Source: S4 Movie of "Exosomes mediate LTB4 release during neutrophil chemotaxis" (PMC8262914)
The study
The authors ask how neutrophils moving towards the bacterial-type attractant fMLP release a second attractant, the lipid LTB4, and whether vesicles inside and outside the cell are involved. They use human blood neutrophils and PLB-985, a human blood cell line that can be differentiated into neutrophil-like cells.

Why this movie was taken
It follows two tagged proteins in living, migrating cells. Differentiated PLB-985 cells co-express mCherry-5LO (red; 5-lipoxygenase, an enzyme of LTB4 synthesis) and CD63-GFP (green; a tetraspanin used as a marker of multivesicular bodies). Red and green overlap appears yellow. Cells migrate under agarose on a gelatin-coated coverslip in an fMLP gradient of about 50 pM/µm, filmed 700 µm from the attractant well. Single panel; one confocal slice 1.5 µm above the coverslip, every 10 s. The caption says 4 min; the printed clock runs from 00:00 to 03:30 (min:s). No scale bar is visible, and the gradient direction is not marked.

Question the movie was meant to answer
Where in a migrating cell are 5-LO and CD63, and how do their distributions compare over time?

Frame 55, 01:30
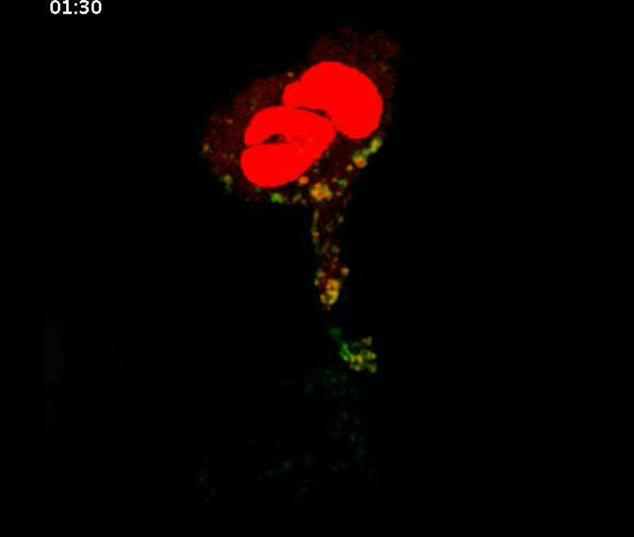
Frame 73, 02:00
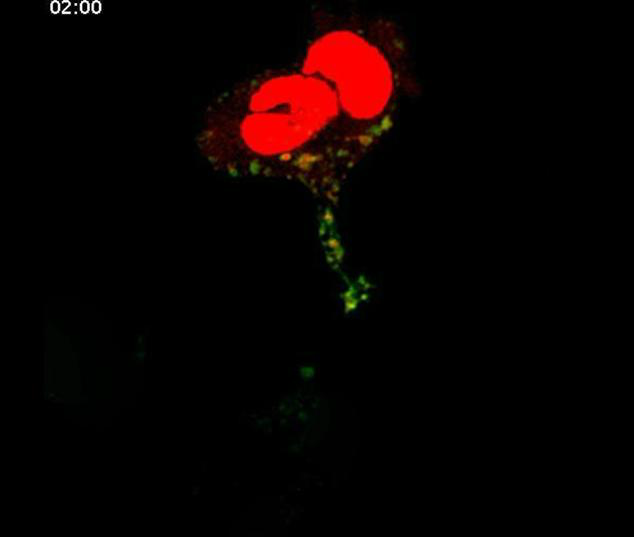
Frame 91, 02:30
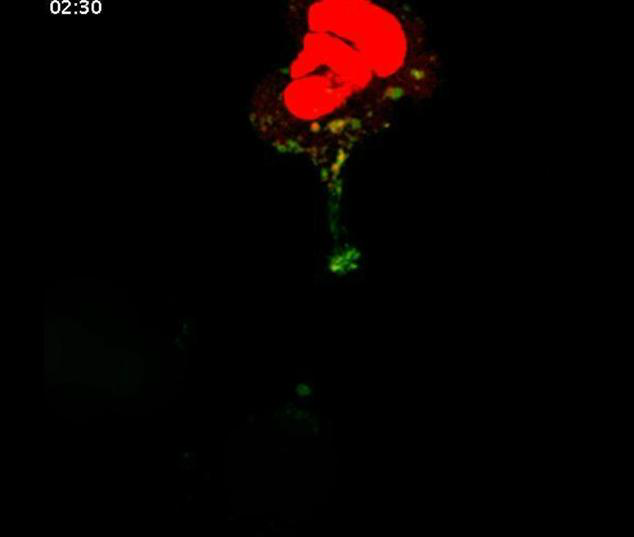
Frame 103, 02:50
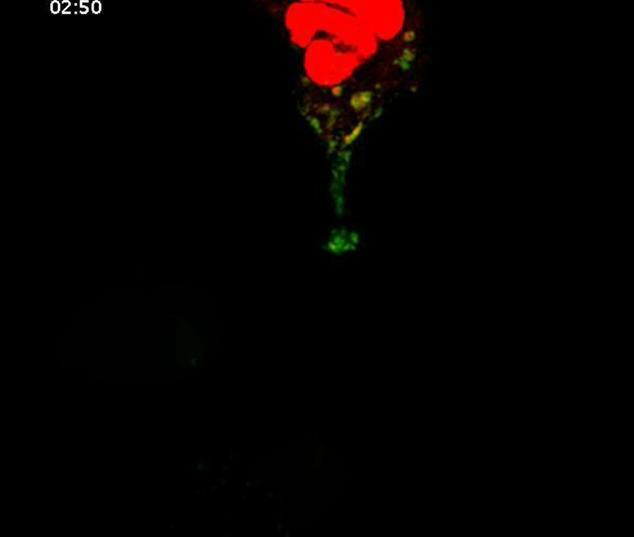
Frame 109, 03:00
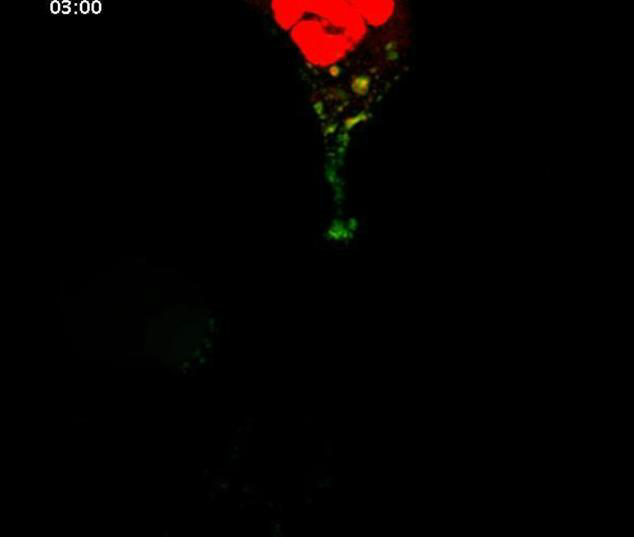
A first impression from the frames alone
The tail sorts its contents: compartments rich in both proteins collect at the neck and the outer shaft becomes CD63-dominated. Frames: at 02:00 doubly labelled puncta line the tail. By 02:10 to 02:30 they sit near the neck, having moved faster than the nucleus, and the outer shaft is almost only CD63. Inference: selective forward transport of 5-LO-rich carriers, or size filtering in a narrowing tube, would leave small or 5-LO-poor membranes behind. This would be a spatial sorting of carriers during rear retraction. It differs from loss within the cluster because carriers are seen changing place.

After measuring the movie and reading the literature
Bright labelled compartments clear from a retracting cell tail
In one filmed neutrophil-like cell, the bright compartments carrying both 5-LO and CD63 shift from mid-tail to the cell body while the tail retracts, leaving a dim outer tail poor in 5-LO; bright 5-LO-poor compartments shift forward too, so sorting by 5-LO is not shown.

Everything here rests on one cell and one retraction. The tests that would settle the mechanism (fast 3D tracking, microtubule and myosin inhibitors, carriers of equal size) cannot be run on this movie, and the one test of the tracks that could be run did not give a unique answer.

At 1:50 bright compartments carrying 5-LO and CD63 fill a bulb in mid-tail; at 2:20 such compartments sit at the neck. Are these the same bodies? By eye two of two move forward with a steady red/green ratio. Automatic matching agrees under loose position rules; under tight ones, one body vanishes or stays and dims. I therefore rely on a measure without identities. From 2:00 to 2:40 the bright double-positive signal keeps roughly the same total while its mean position goes from 0.36 of the way to the cluster to 0.02. Its rear edge advances about 61 pixels in 20 s, against 20 for the nucleus rear and 28 for the cluster. That supports a shift through the tail. Against it as the whole story, in the preceding 10 s the double-positive signal halved and green-dominant area more than doubled in mid-tail, which looks like loss of red in place, or exit from the slice.

The outer shaft is emptied rather than enriched: 94% of its red and 74% of its green go. What stays is dim, blurred and red-poor even against body pixels of equal green brightness, although a hidden display floor could exaggerate this.

The sorting claim fails in its specific form. Bright green-dominant signal also shifts forward, from 0.52 to 0.15 between 2:00 and 2:20, as does one green-dominant punctum followed by eye. The simplest reading is that bright compartments and cytosol clear into the body as the tail contracts, leaving dim CD63 membrane. Squeezing, motor transport and attachment to the body are untested, and what the residual membrane is remains inferred.

S3 Movie, with 5-LO only, shows puncta biased towards the neck in one bulb, without a steady trend; it cannot test sorting.

The source figure for this experiment, Fig 2C, is an early still labelled for co-localization; S1 Fig and the passages read add no such movement. The nearest opened work beyond it describes endo-lysosomes collecting at the uropod, CD63-negative LTB4 exosomes and shed uropod trails. What is left as new is modest: a single case of co-labelled compartments clearing from a retracting tail.

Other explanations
1) Loss of mCherry in place (bleaching, release or dilution). For: double-positive red halves at 1:50-2:00 while green-dominant area more than doubles in mid-tail; one matching setting has a yellow body staying and dimming; body cytosolic red falls 42>24; cluster R/G falls 0.60>0.23. Against: after 2:00 double-positive signal is kept while its place changes; body compartments stay near R/G 1. About 17% as main cause; probably contributes.
2) Movement through the single slice, or a display floor. Background is exactly 0; adding 30 grey levels of red brings dim outer shaft to 0.87-1.08, although inner shaft (1.26-1.47) and body (1.74-2.03) rise too. The residue is blurred. About 13%.
3) Selective transport of 5-LO-rich carriers. For: the double-positive class ends nearest the neck. Against: green-dominant bright signal also moves forward. About 8%.
4) Size filtering in a narrow tube. For: bright, discrete bodies go and diffuse signal stays. Against: the forward green punctum has a half-maximum area (66-106 px, excluding the contaminated 2:10 point) like or below the yellow bodies (83-142 px from 1:50), a check. No size-matched test. About 7%.

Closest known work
Nearest opened: PMC8262914 (source): 5-LO and CD63 co-localize at the trailing edge. New here: in 1 cell the bright co-labelled signal clears from the tail towards the body during retraction.
PMC13503823 (passages opened): endo-lysosomes accumulate at the T-cell uropod. Same: rear compartments; differs: no clearing in the passages read.
PMC12922757 (passages opened): states that nuclear-envelope MVBs release FLAP-positive, CD63-negative LTB4 exosomes. Same: 5-LO machinery and CD63 can separate; differs: no tail movement in the passages read.
PMC7190671 (passages opened): CD63 trails and retraction fibres in HT1080 cells. Differs: extracellular deposits, no 5-LO.
PMC7806483 (passages opened): elongated neutrophil uropods detach as trails bearing CD63. Differs: shedding, not recovery.
PMC4221698 (passages opened): granule exocytosis proposed to free the uropod. Differs: no return of compartments.
PMC3808352 (title and abstract only): uropod retraction uses RhoA and myosin.
PMC4711796 (opened, no match for the searched words).

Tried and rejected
Single-body tracking as proof: dropped, because automatic matching depends on the position prior. My hand tracks beat uniform tail shortening in most intervals (for example 30 and 40 px against 13-15 at 2:00-2:10), but rest on those matches.
Forward movement of the whole tail: the cluster recoils about 61 px at 1:50-2:20, so comparison with the nucleus alone overstates the effect.
'Almost only CD63': weakened by the zeroed background and the 74% loss of green.
Global bleaching: cytosolic red falls, body compartments mostly hold their ratio.
S3: first segmentation split the bulb and was unstable. With hand-set ends, 0.60-0.87 of spot signal is in the front half in 16 of 17 samples, 0.36 in one, against 0.43-0.54 for diffuse signal; mean position shows no steady trend (0.46-0.65). Samples are one cell over time, not replicates, and its clock (2 s per frame) disagrees with the caption (30 s).

